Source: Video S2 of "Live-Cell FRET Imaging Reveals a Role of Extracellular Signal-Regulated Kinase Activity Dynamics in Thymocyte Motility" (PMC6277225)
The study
The authors made knockin mice carrying EKAREV, a FRET biosensor for ERK activity, in the ROSA26 locus, and use two-photon microscopy to follow ERK activity and cell movement in T cells and developing thymocytes in tissue.

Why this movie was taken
It follows thymocytes in the cortex of an intact thymic lobe explanted from a Lck-EKAREV-NLS mouse, as the thymus is hard to film for long in the living animal. No drug or stimulus is mentioned. Lck-Cre switches on the nuclear-targeted sensor in T-lineage cells, so each coloured blob is mainly a thymocyte nucleus. Single panel after a title card. Colour appears to be the FRET/CFP ratio in intensity-modulated display: by the usual convention warm colours mean higher ERK activity, cool colours lower, and brightness follows signal intensity (no colour key is seen in the frames supplied). The clock is in minutes; imaging lasts 20 min. Scale bar 10 µm according to the legend, though this looks small for the cell sizes.

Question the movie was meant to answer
How does ERK activity in individual cortical thymocytes compare between cells, and does it change over 20 min?

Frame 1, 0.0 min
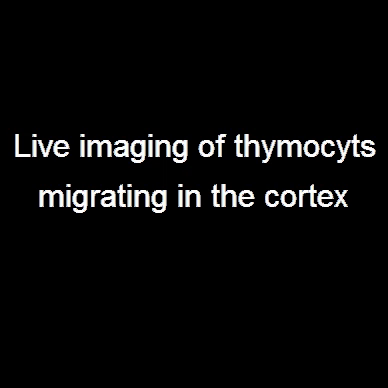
The thymic cortex is a dense crowd of immature T cells, mostly CD4+CD8+ double-positive thymocytes, moving through a mesh of cortical epithelial cells that display self-peptide on MHC. From other work, each thymocyte crawls and samples these ligands with its newly assembled T cell receptor. Receptor engagement passes through LAT, Ras, Raf and MEK to ERK. Weak signals with sustained, modest ERK activity tend to favour positive selection, strong ones a sharper ERK response and deletion, and cells that receive no useful signal die by neglect. Signalling can also slow or arrest a cell, so movement and ERK activity may be coupled.

EKAREV reports this pathway's output: when ERK phosphorylates the sensor, it folds and FRET rises, while phosphatases reverse the change. Because the sensor is held in the nucleus, it reports nuclear ERK activity, balanced against those phosphatases, within minutes. With no added stimulus, any differences between cells should reflect their own recent encounters, maturity or other inputs such as chemokines.

The only frame so far is a title card announcing thymocytes migrating in the cortex. No cell is visible, so neither basal ERK activity, its spread between cells, nor motility can be judged yet.

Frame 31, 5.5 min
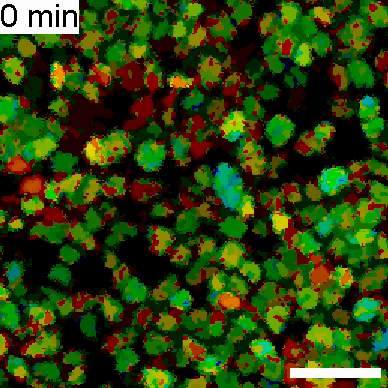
At the clock's 0 min, the unstimulated cortex already holds thymocytes with different nuclear ERK activity. Most nuclei give intermediate ratios, while scattered bright ones read clearly higher and a smaller set lower; the dim, speckled high-ratio patches are less trustworthy because weak signal makes the ratio noisy. High and low cells sit side by side: a large, elongated low-ERK nucleus nearly touches a small one with a higher ratio. That mosaic argues against one shared diffusible cue setting ERK everywhere, and fits each cell integrating its own receptor contacts, stage and phosphatase level, though the ligands are not visible.

The large low-ERK nucleus could be a cycling blast or two overlapping cells. The dark gaps among packed nuclei probably hold unlabelled epithelial cells, macrophages or vessels. One time point cannot separate stable differences from pulses caught at different phases, nor show motility.

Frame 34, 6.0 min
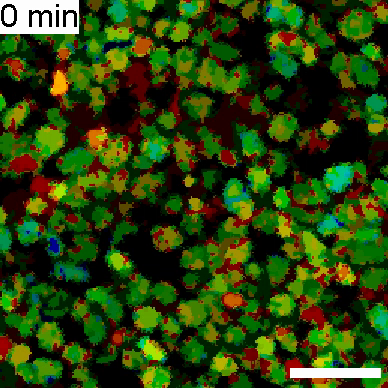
Within the clock's first minute, thymocytes in the unstimulated cortex are already changing places, while the overall mix of ERK activities stays much the same. Many nuclei shift, appear or vanish around others that barely move, as expected if motile cells thread between slower ones and cross the optical plane. The main dark gaps persist, which fits a comparatively fixed stroma.

Several nuclei keep their state: a high-ERK cell at the edge of a gap, another deeper in the crowd, and a bright low-ERK cell stay near their positions with similar ratios. That weakens the idea that the mosaic is only noise, though under a minute is too short to rule out slow pulses. A flattened high-ratio nucleus reads lower and then disappears; leaving the plane explains this as well as ERK deactivation does.

The large low-ERK nucleus shrinks as a higher-ratio signal appears over part of it, favouring overlap or movement out of plane over a real ERK rise.

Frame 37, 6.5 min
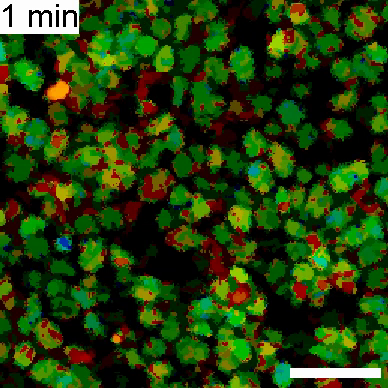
High ERK activity lasts in individual thymocytes while their neighbours keep moving. The bright high-ERK cell near the upper gap and another deeper in the crowd hold similar ratios and barely travel. The upper one goes from upright to broader and rounder, so it is not inert. TCR engagement could both hold ERK on and slow a cell, but a small low-ERK cell also shifts little, so slowness alone does not mark signalling. Autofluorescent macrophages could also give stationary high-ratio signals, particularly where the deeper one sits in a dim high-ratio halo.

By contrast, an intermediate-ERK thymocyte advances roughly half a cell diameter along the central gap and its nucleus elongates, as expected when a crawling cell squeezes through crowded stroma.

The bright low-ERK nucleus beside the right-hand gap rises stepwise to an intermediate ratio. ERK could be switching on there, yet its lengthened outline leaves an overlapping cell just as likely.

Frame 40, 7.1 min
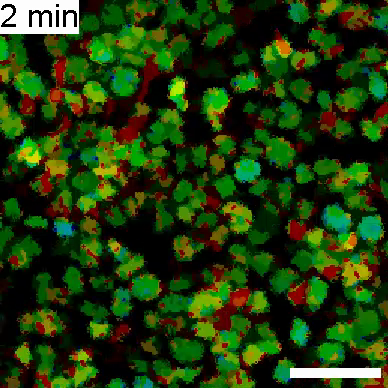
Neighbouring thymocytes keep independent ERK states as the crowd moves, but the most conspicuous "high-ERK cell" now looks less secure. The one by the upper gap shrinks and fades in steps while its ratio stays mostly high, with a brief dip. That fits a nucleus leaving the focal plane better than phosphatases switching ERK off. Its remnant joins a dim, high-ratio strand, and similar strands line the gap and run beneath the deeper high-ratio body. These branched shapes are unlike nuclei and are probably autofluorescent macrophages or stroma, so my earlier reading of both bodies as sustained ERK in thymocytes was too confident.

Low ERK is better supported. The small low-ERK cell keeps its low state while creeping about a cell diameter, and two nuclei beside the right-hand gap settle at lower ratios and hold them. A narrow nucleus beside the upper gap brightens and rises in ratio within 15 s, then partly returns; a cell sliding into focus could explain this as well as a brief ERK pulse.

Beneath this mosaic the whole field is easing: about one in eight of the brighter nuclei reads clearly high, against more than one in five during the first minute. ERK may be settling after handling of the lobe, but the signal dims too, so bleaching or focus could contribute.

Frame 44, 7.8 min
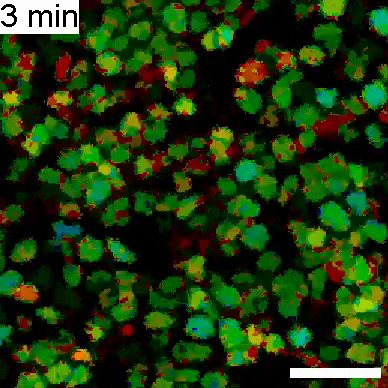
A new high-ERK thymocyte candidate has appeared at the far edge of the upper gap. A nucleus-sized body there goes from small and moderately high in ratio to larger, round and clearly higher, then holds for two time points. Its compact outline suggests a thymocyte rather than the branched strands. ERK may have switched on within tens of seconds, as kinase outpaced phosphatase after a receptor contact, but an already active cell rising into focus would also enlarge this way.

Across the gap, the narrow nucleus thins, then rounds up slightly farther along at a fairly high ratio, consistent with a cell squeezing forward, though its identity is uncertain midway. The dim strand beside it breaks up while many neighbours change together, suggesting slight focal drift.

Of the two low-ERK nuclei beside the right-hand gap, one stays low to low-to-intermediate almost in place, while the other rises to intermediate. A third low-ERK nucleus comes into view next to them at the end. The small low-ERK cell near the central gap also stays low throughout. Such steady cells are better evidence than brief flickers for lasting differences between neighbours.

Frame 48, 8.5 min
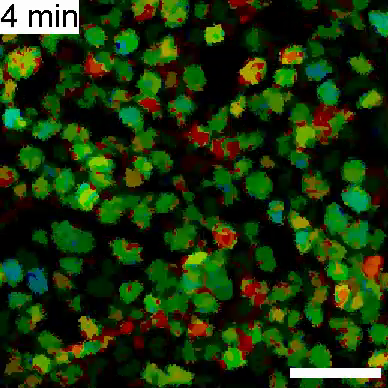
Thymocytes in this unstimulated cortex combine high ERK with both staying and moving. The compact high-ERK candidate across the upper gap remains in place for the whole interval, its ratio flickering between moderately and clearly high without a trend. That persistence supports sustained activity over a brief pulse, though not its identity as a thymocyte. In contrast, a compact high-ratio body beside a low-ERK nucleus shifts nearly a cell diameter before it is lost. If it is one cell, high nuclear ERK does not require arrest.

A large, mottled high-ratio body enters near the opposite tissue edge and persists; a blast, overlapping thymocytes or a macrophage with engulfed material are all possible.

In the final step, a long high-ratio strand appears while many neighbours change together, probably stroma or autofluorescent macrophages coming into focus. It joins a previously steady, small high-ratio spot, making that spot doubtful as a thymocyte. I can no longer follow the low-ERK cell near the central gap, so its lasting state remains unproven beyond the earlier interval.

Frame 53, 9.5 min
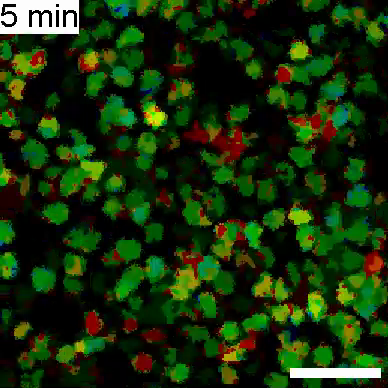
Individual thymocytes keep exchanging high and low ERK signals between about clock minutes 4.5 and 5.5, while the population mix stays broadly similar within that minute. That argues against a fast tissue-wide ERK wave, although clearly high nuclei are fewer than at the start. The compact high-ERK candidate across the upper gap shrinks unevenly into a dim nucleus of intermediate ratio. Phosphatases may have outpaced ERK, but a cell leaving focus and another replacing it fits equally well, so its persistence was limited.

A bright, high-ratio nucleus appears beside a low-ERK pair within about half a minute and stays nearly still. Its brightness makes the ratio more reliable than in the strands. Because the signal intensifies while the ratio eases slightly from its first reading, entry into focus is likelier than ERK switching on there.

Low ERK is also held in place: a bright low-ERK nucleus beside the right-hand gap, in view since about 3 min, hardly moves and mostly stays low. The long strand breaks into patches while the branched central body persists, supporting stroma or macrophages. A compact high-ratio body at the tissue's far side also stays put, but its cell type remains uncertain.

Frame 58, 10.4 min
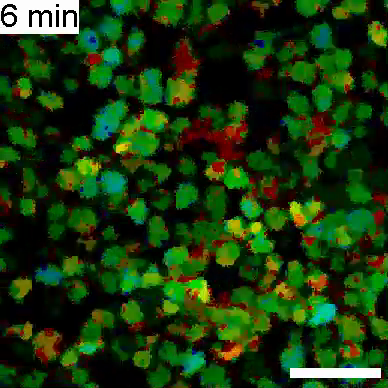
A low-ERK thymocyte slides in beside a higher-ERK one below the right-hand gap, and together they imitate ERK switching off. The bright nucleus there begins intermediate with a high-ratio patch. A low-ratio lobe then appears on one flank and the joint outline enlarges; by the end a bright low-ERK nucleus lies against an intermediate one. Two cells with different ratios explain the apparent drop better than phosphatases outpacing ERK in one cell, though some decline in the first nucleus cannot be excluded.

Nearby cells do not share the change. The high-ERK nucleus beside the gap stays high and barely moves, although its longer, higher-ratio end suggests a second cell overlapping it. The elongated low-ERK nucleus in the upper crowd becomes more distinct and stays low, whereas its bright high-ERK neighbour holds for most of the minute, then blends into intermediate-ratio nuclei. Its loss could be movement or deactivation. This local mixture favours cell-by-cell control.

The branched central body persists, supporting stroma or macrophages over a thymocyte.

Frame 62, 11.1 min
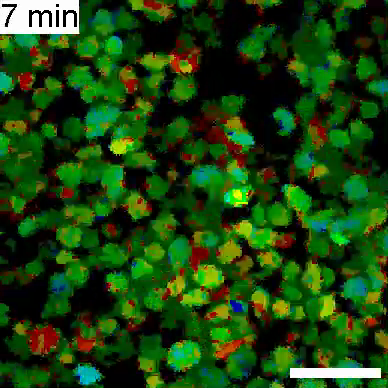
Neighbouring thymocytes hold opposite ERK states while cells around them keep exchanging places. In the upper crowd, the elongated low-ERK nucleus stays low and broadens slightly, while a bright nucleus beside it stays moderately to clearly high and hardly moves. Both persist throughout, so this pair is better evidence than isolated spots for cell-by-cell balance of kinase and phosphatase, perhaps set by different receptor contacts.

The low-ERK nucleus below the right-hand gap flattens in the first step and then sinks to a small, dim remnant, while the nucleus beside it stays, confirming two cells. Beside the gap itself, the high-ERK signal shrinks to a patch next to an intermediate nucleus, which alone remains. Replacement fits better than deactivation. The bright central nucleus appearing last has a high core and low rim, probably overlap or movement rather than an ERK gradient.

Clearly high nuclei are now scarce across the field, about one in twenty of the brighter ones against more than one in five at 0 min. A slow fall in ERK or unequal bleaching of the two fluorophores could do this; the image brightens in this minute, so dimming alone does not explain it.

The mottled body near the tissue edge stays fixed, still consistent with a macrophage.

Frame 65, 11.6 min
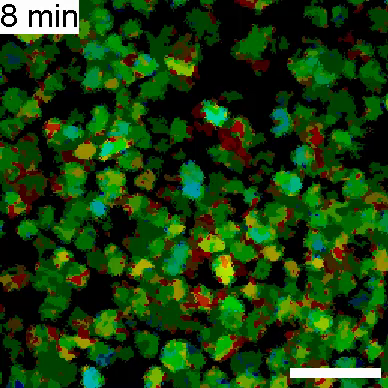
A low-ERK thymocyte sets out across the upper gap, the clearest crawl so far. Its bright, compact nucleus leaves the edge of the central strand and covers nearly two of its own diameters in about 45 s, keeping a low to low-to-intermediate ratio. A high-ERK thymocyte moves as well: the bright nucleus below the central high-ratio strands advances almost one diameter in small, same-direction steps and elongates, as a squeezing cell would. Its ratio stays high and is highest at one end by the close. A low-ERK nucleus across the strand stays put, so neither ERK state fixes whether a cell moves.

A small, very-low-ratio nucleus nearby rises stepwise to intermediate. ERK may be activating, but its signal brightens and enlarges too, so a cell entering focus is as likely. Beside the right-hand gap, a slowly shifting nucleus rises to high, then becomes a two-part, lower-ratio shape: a pulse or overlap.

The upper-crowd contrast is only partly durable. The elongated low-ERK nucleus keeps its state for most of the interval, but its round, bright high-ERK partner gives way to a low-to-intermediate nucleus nearly twice as long, so cell exchange fits better than deactivation.

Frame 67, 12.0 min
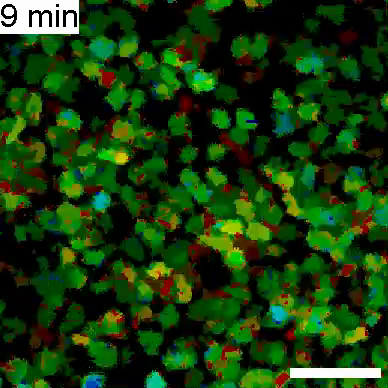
A low-ERK thymocyte finishes crossing the open space, so crawling occurs in low-ERK cells as well as in the high-ERK one I followed. Its bright, compact nucleus moves about two diameters across the upper gap in two similar steps, roughly four diameters since it left the central strand 75 s ago, and reaches cells on the far side. Its ratio is low at first and only slightly higher by the end. A smaller low-ERK nucleus in the crowd keeps its state and hardly moves. Low ERK therefore does not predict speed here, though the sample is small.

The high-ERK nucleus below the central strands is a possible switch-off: it advances a little, rounds up, and its ratio falls stepwise to intermediate while it stays bright. Phosphatases may be outpacing a waning input, but exchange with a neighbour remains possible.

The large, low-ERK central nucleus rises to intermediate and resolves into two adjoining nuclei. That fits overlapping cells or a focal shift better than ERK activation, and nothing visible demonstrates division.

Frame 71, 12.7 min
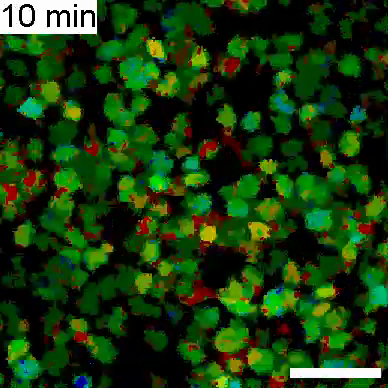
ERK activity around the lower central gap is not settling to one level. The nucleus I called a possible switch-off reverses: it stays bright and almost in place while its ratio climbs from intermediate to clearly high over two steps, then it fades into noisy patches. Kinase could briefly outpace phosphatase, but so quick a fall, rise and loss more likely reflects cells overlapping or exchanging in focus, so my earlier switch-off reading now looks weak.

A steadier contrast lies just above. A thymocyte beside the gap becomes high in the first step and mostly stays so, hardly moving, while a neighbour across the strands keeps a low-to-intermediate ratio throughout. Different receptor contacts or phosphatase levels could hold them apart.

Farther along, a bright low-ERK nucleus shifts about one cell diameter, then rises stepwise to intermediate without dimming. This may be ERK activation, but its identity is lost among adjoining nuclei by the end.

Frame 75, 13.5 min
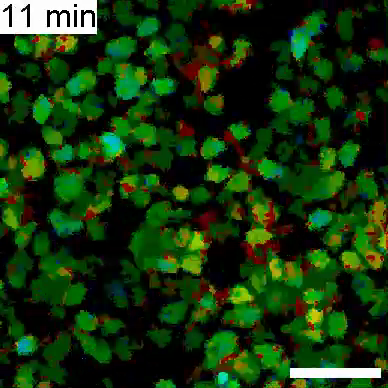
Thymocytes in the cortex keep ERK low whether they stay put or creep. One bright nucleus in the upper crowd reads low from the first step and holds that ratio almost in place. Another, toward the tissue edge, stays fairly low while it lengthens and shifts roughly half a diameter. Their brightness makes noise an unlikely cause, so each may lack a recent activating contact or have stronger phosphatase activity.

High ERK around the lower central gap lasts less well. The steady contrast I described there was short-lived: one high-ratio nucleus disappears in the first step. The other gives way at the same spot to a dull, extremely high-ratio patch, then a bright nucleus whose ratio eases to moderately high. A thymocyte crossing over autofluorescent stroma explains this better than an ERK spike and decline.

Moderately high nuclei also gather along the gap's flank, possibly through traffic. The diagonal strand keeps its place and the branched upper body reappears, again favouring stroma or macrophages.

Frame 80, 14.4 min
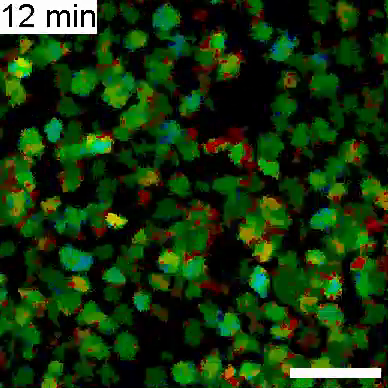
Crowded thymocytes are producing apparent ERK switching simply by passing over one another. The bright nucleus I described as holding low ERK in the upper crowd gains a high-ratio half beside a low one, reads low-to-intermediate again, then ends elongated with opposite ratios at its two ends. Two thymocytes with different ERK states explain this better than one reversing within a minute, so its apparent stability was partly an accident of overlap. A neighbour farther out turns from low to high as it narrows, then rounds up and is low again. A pulse in a squeezing cell is possible, but replacement is likelier.

Beside the lower central gap, a bright low-ERK nucleus appears and creeps along the rim, about two-thirds of its own diameter in half a minute, with its ratio unchanged, while high-ERK nuclei remain just ahead of it. Such close contrast again favours local control, probably by receptor contacts or phosphatase level, and shows low ERK in a moving cell. In the crowd on the far side of the gap, one nucleus falls from intermediate to low while staying bright and in place, a tentative ERK decline.

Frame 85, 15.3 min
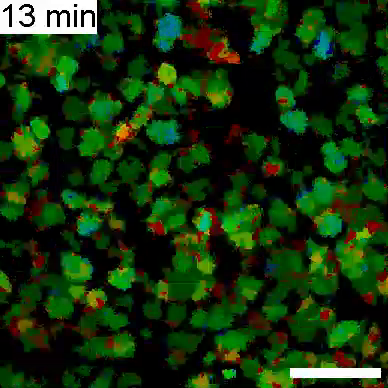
A small high-ERK signal builds almost in place in the upper crowd, the best candidate for activation in this minute. It begins moderately high, brightens over the next step, then reads very high, while nearby nuclei stay low to intermediate. ERK outpacing its phosphatases after a receptor contact could do this within tens of seconds. However, it starts at the end of a diagonal chain of overlapping nuclei and ends ragged and speckled, so another cell or autofluorescent stroma entering focus is equally plausible.

Low ERK lasts better. A large nucleus just beyond that signal holds a low-to-intermediate ratio through most of the minute, one beside the upper gap ends clearly low without moving far, and one beside the right-hand gap has stayed mostly low to low-to-intermediate, almost in place, for nearly four minutes. These again fit cell-by-cell control.

The low-ERK nucleus beside the lower central gap creeps about one more diameter along the rim, still low, then gives way to a dim low remnant. The moderately high nucleus seen at the rim afterwards was already next to it, so no switch in ERK is needed. The tentative decline I noted across the gap largely holds, easing upward only at the end.

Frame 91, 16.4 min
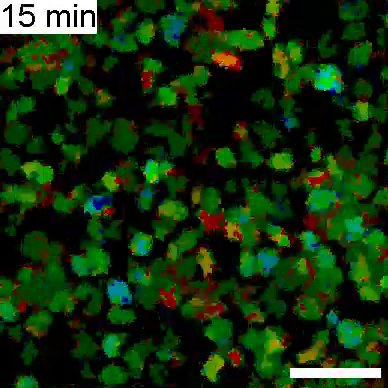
Low nuclear ERK persists while one thymocyte crawls and another leaves the plane. A bright low-ERK nucleus enters at the far edge of the upper gap, advances more than one diameter, most of it in the first half minute, then slows; its ratio lifts only slightly and unevenly at the end. The low-ERK neighbour across the opening stays put for three steps, then shrinks to a small, still-low remnant, as expected of a cell sinking out of focus rather than changing ERK.

An apparent fall of ERK in the lower crowd is a change of cell. An intermediate nucleus and a dim low-ERK one lie side by side for several time points; the low one brightens while the other leaves, and it then stays low and nearly still. Both are visible at once, so phosphatases need not have acted.

The activation candidate in the upper crowd flickers at high ratio almost in place, then fades out, so it shows no sustained ERK. Similarly, a nucleus drifting into the upper gap rises to moderately high, but its final very-high reading is a shrinking, speckled remnant and therefore untrustworthy. A bright, very-high-ratio body at the gap's edge, joined to a dim branched patch, stays fixed throughout and is more likely a macrophage or stroma than a thymocyte.

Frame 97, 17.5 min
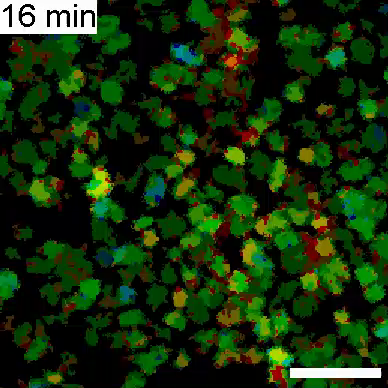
A moderately high-ERK thymocyte crawls past a low-ERK neighbour that hardly moves, and both largely keep their states. At the edge of a dark gap away from the central strands, a bright nucleus appears already high in ratio and advances over one diameter within a minute in same-direction steps, well beyond the slow sideways drift of the tissue around it. Its brightness makes noise unlikely, and with no rise seen first, entry into focus fits better than ERK switching on. The neighbour it approaches stays bright, easing only from very low to low-to-intermediate. This is among the clearest signs here that high ERK does not require arrest, and the two cells probably differ in receptor contacts or phosphatase level.

Nuclei appear across much of the upper gap within about half a minute, as the whole tissue shifts sideways. Thymocytes could be filling the space, but so sudden a change fits a shift of the focal plane better.

The low-ERK nucleus at the far edge of that gap rises to moderately high over about half a minute, almost in place. ERK may be activating, but it dims and shrinks meanwhile and a low-ERK nucleus lies close by at the end, so cell exchange is as likely. The branched upper body persists, consistent with stroma or macrophages.

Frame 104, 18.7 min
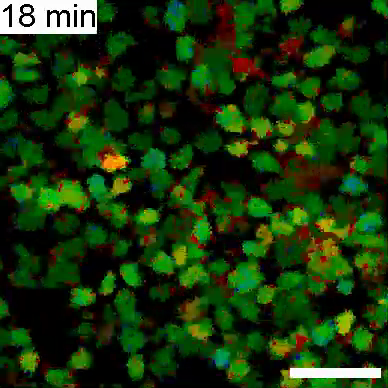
A high-ERK thymocyte crawls forward and then stalls without losing its signal. The bright nucleus I followed at the edge of the dark gap travels about one diameter within three-quarters of a minute, narrowing on the way, then broadens and hardly moves. Its ratio starts mixed, becomes clearly high, eases and recovers, staying above its neighbours throughout and averaging higher than in the previous minute. This strengthens the case that high nuclear ERK is compatible with both crawling and pausing. The stall could be a new receptor contact, but the ratio was already up before the cell stopped, and crowding could stop it too.

A low-ERK nucleus emerges right beside it and remains in place, its ratio drifting only to low-to-intermediate. Another across a narrow opening also stays low through most of the interval, so the active cell does not raise ERK in its neighbours.

A very-high patch nearby gives way to intermediate nuclei within two steps, then partly returns before fading again; overlap with another cell or stroma explains this better than repeated ERK pulses.

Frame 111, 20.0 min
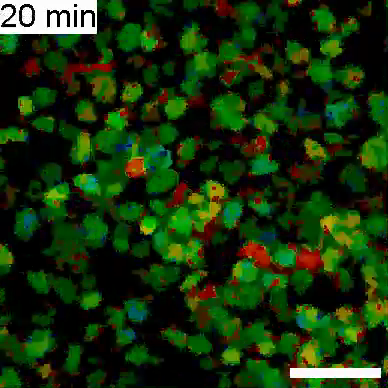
The high-ERK thymocyte that stalled beside the dark gap starts creeping again, and its nucleus can now be followed at every time point since it appeared at about 15.5 min, the longest unbroken high-ERK run here. In this last stretch it moves a little over one diameter, first elongated and then compact. Its ratio wavers between high and very high while adjoining nuclei stay low or intermediate, and on average it has climbed from the moderately high level at which it entered, though the field around it has not. Receptor input outweighing phosphatases could do this, making it the best candidate for rising ERK within one cell, although a dying cell or one with autofluorescent contents could also look this way.

A moderately high-ERK nucleus nearby advances further, over one diameter. Its ratio rises slightly and then eases as it narrows, too small a change to call a pulse.

Two very-high patches beside the lower central gap stay almost fixed and end up linked by a strand, favouring macrophages or stroma.

The movie therefore ends with ERK still differing from cell to cell. The field-wide ratio fell over roughly the first seven minutes and has been nearly flat since, so there is no sign of a late tissue-wide rise. Cell traffic and focus still prevent confirmation of most apparent switches.

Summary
Cortical thymocytes crawl through stroma, where T cell receptor contacts and other inputs can drive Ras–Raf–MEK–ERK signalling while phosphatases oppose it. The nuclear EKAREV ratio reports that balance. High-, intermediate- and low-ERK nuclei are already intermixed at 0 min by the movie's clock and remain so to 20 min, with no visible wave. Because no stimulus was reported, this probably reflects each cell's own contacts, maturity or phosphatase level, none of which is visible. Over this mosaic the whole field eases: clearly high nuclei fall from over one in five of the brighter ones at the start to about one in twenty by 7 min, then stay at roughly 3–10%.

Thymocytes meanwhile exchange places. A low-ERK cell crosses the upper gap between about 7.75 and 9 min, covering some four nuclear diameters. One high-ERK nucleus is followed from about 15.5 to 20 min as it crawls, pauses and creeps again. Several apparent ERK switches were overlap or focus, including neighbours seen side by side at about 6 and 14 min. The upper gap stays mostly open until about 15 min and then partly fills within half a minute as the tissue shifts, so a change of plane is likelier than cells closing it.

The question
The movie partly answers it. Differences between cells are clear: bright neighbours have distinct ratios throughout, and several low-ERK nuclei hold a low to low-to-intermediate ratio for about two to four minutes, so noise alone cannot explain them. Most readable nuclei are intermediate, with low and high minorities. Dim, speckled or branched very-high signals should not be counted as thymocytes.

Change within a cell over 20 min is not established, because none could be followed throughout. The best candidate for a rise is the high-ERK nucleus of 15.5–20 min, which flickers but climbs from moderately to very high. Candidate falls at about 6 and 14 min are cell exchanges, and one at about 9 min is unresolved. Stable ERK over 20 min is equally unproven.

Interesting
1. Nuclear ERK does not predict movement in the few cells followed: high-ERK cells crawl or pause, and low-ERK cells cross gaps or stay put. In thymic slices given a negative-selecting peptide, cortical thymocytes stopped as calcium rose, within about 30 s (PMC3660248), so calcium may control stopping here instead. I am moderately sure. Three-dimensional tracking with EKAREV and a calcium reporter, with and without MEK inhibition, would test this.

2. Very-high-ratio structures that are branched or fixed persist for minutes. One body at the edge of the upper gap stays from about 13 to beyond 18 min, and two patches are linked by a strand at 20 min. They may be autofluorescent macrophages, perhaps holding dead thymocytes, or stroma. I am fairly sure they are not ordinary thymocyte nuclei, but unsure what they are. Imaging sensor-free thymus, macrophage labels and apoptosis markers would help.

3. The early field-wide fall in ratio is the opposite of what the same study's movie shows after anti-CD3 injection, where high-ratio T cells become more common by 15 min. Basal ERK could be settling after the lobe was explanted, but unequal CFP and YFP bleaching or focus drift may explain it, since the signal dims as well. My confidence in a biological cause is low. Counts through full volumes in several lobes, with a phosphorylation-dead sensor and MEK inhibition, would distinguish these.

